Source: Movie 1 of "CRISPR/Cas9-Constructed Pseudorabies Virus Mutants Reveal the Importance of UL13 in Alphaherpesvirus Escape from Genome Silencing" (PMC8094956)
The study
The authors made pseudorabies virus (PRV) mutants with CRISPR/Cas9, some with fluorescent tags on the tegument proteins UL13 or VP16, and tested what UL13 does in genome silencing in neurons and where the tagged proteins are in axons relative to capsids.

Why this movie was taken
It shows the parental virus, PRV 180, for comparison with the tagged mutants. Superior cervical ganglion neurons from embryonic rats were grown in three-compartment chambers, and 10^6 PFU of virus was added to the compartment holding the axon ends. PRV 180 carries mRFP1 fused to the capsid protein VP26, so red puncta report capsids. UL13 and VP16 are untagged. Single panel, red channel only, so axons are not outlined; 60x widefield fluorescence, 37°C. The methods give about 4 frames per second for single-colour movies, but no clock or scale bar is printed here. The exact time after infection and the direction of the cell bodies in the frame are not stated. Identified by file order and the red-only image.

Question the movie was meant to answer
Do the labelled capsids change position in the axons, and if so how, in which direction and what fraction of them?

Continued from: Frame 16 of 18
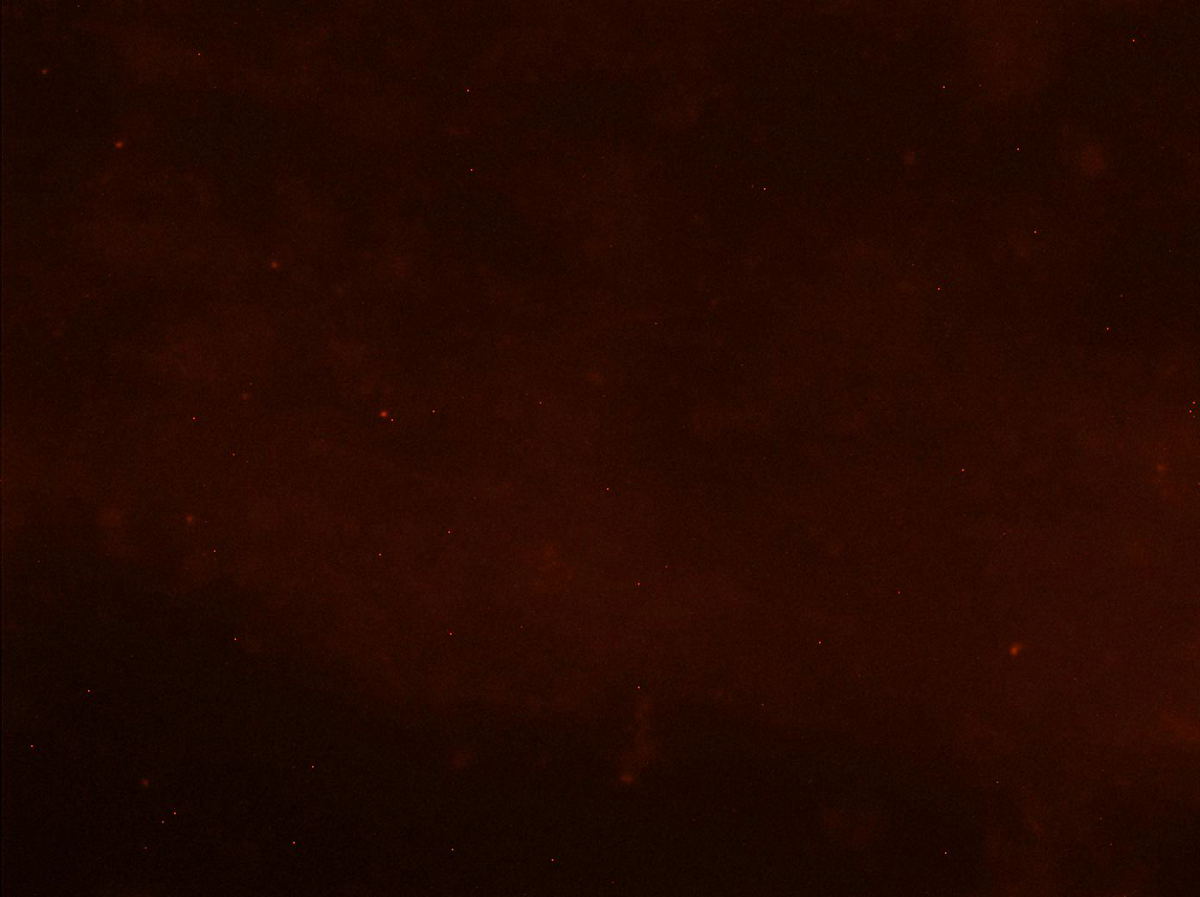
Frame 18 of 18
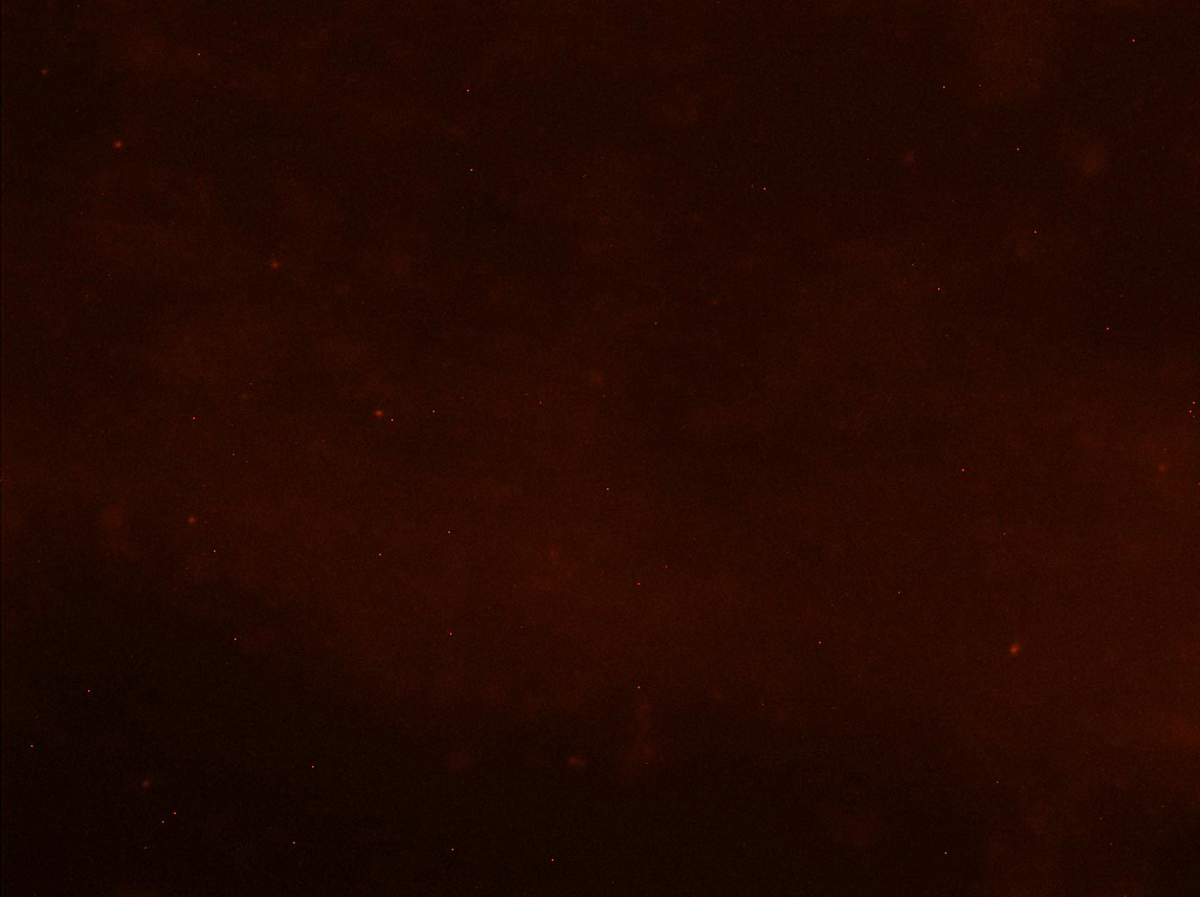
Most capsids are now parked, but dynein-like transport has not stopped: the lower-axon capsid that had just begun to creep makes one long forward step, slightly obliquely, then almost halts. It ends slightly elongated, so it may be restarting, though a blurred particle could look similar. Its burst probably reflects motors engaging fully after slow movement, or release from an obstacle.

The central capsid, a persistent runner, advances only about one spot width, then holds with at most a slight recoil. The brightest capsid stays put. A faint one moves forward by about a spot width and returns, which fits tethering or weakly opposed motors and supports not calling its earlier backward shift kinesin transport.

Thus one of about eleven clearly advances, or two with the central capsid. Across the movie the moving share varies up to more than half, always with net travel one way. This fits intermittent retrograde transport, though the unmarked soma leaves the direction inferred.

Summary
PRV capsids entering at rat sympathetic axon tips must reach distant nuclei. In other work, inner tegument pUL36 recruits dynein through dynactin (PMC8906396), and wild-type PRV capsids move preferentially toward the soma (PMC5749899). The one-way, stop-and-go travel here fits that mechanism, although no motor is labelled.

At frame 1 the axons hold sparse capsids, some already streaked by motion. Through frame 5 many advance, and the central capsid makes its longest run. By frame 9 three others have entered from the rear and several earlier travellers have parked. At frame 10 the bright entrant is parked while a dimmer one, the central capsid and the lower-axon capsid run. By frame 13 the bright entrant has run again, and two capsids have slipped backward. By frame 18 most are parked, after a last long step by the lower-axon capsid.

No clock is shown, and these steps are too long for dynein at four frames per second, so only frame times are given.

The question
Yes, capsids change position. All clear net travel runs one way along the axons; two small backward excursions are real shifts, but a kinesin-driven cause is unproven. The moving share was at most eight of eleven in frames 1–2 (some short moves were probably jitter), seven of eleven in frames 2–5, about eight of thirteen in frames 5–8, three or four of thirteen in frames 8–9, three of twelve in frames 9–10, five of twelve in frames 10–13, four of eleven in frames 13–16, and one or two of eleven in frames 16–18. These intervals differ in length, so the fall is not a measured decline.

The movie answers partly: movement and shared direction are clear (frames 1, 5, 9, 13 and 18), and the fraction is approximate. The authors' legend calls the transport retrograde, but the frames alone cannot confirm this because the soma is unmarked.

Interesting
1. The central capsid at frame 18 stops almost exactly where another capsid sat at frame 1 before moving ahead along the same path. This could mark a recurrent pause site, such as a microtubule end, organelle or varicosity. Confidence is low to moderate, since only two capsids are involved. Longer tracking with labelled microtubules and mitochondria could test it.

2. Parked capsids lie mostly in the leading part of the field, several having arrived there by frames 5–9. Transport may meet a local obstacle there, or some may be surface-bound particles; chance is also possible. Confidence is low. Mapping pauses across many fields with an axon membrane marker, and labelling envelopes to exclude unfused virions, would separate these.

3. One capsid that advanced between frames 1 and 5 creeps back more than two spot widths between frames 7 and 12, then partly returns; the lower-axon capsid slips back nearly two spot widths at frame 13 and recovers by frame 16. Other parked capsids do not share these shifts. Kinesin pulling, tether recoil or axon movement could do this. Confidence that the shifts are real is high, but confidence in any cause is low. Faster imaging with an axon marker and kinesin-1 inhibition would help.

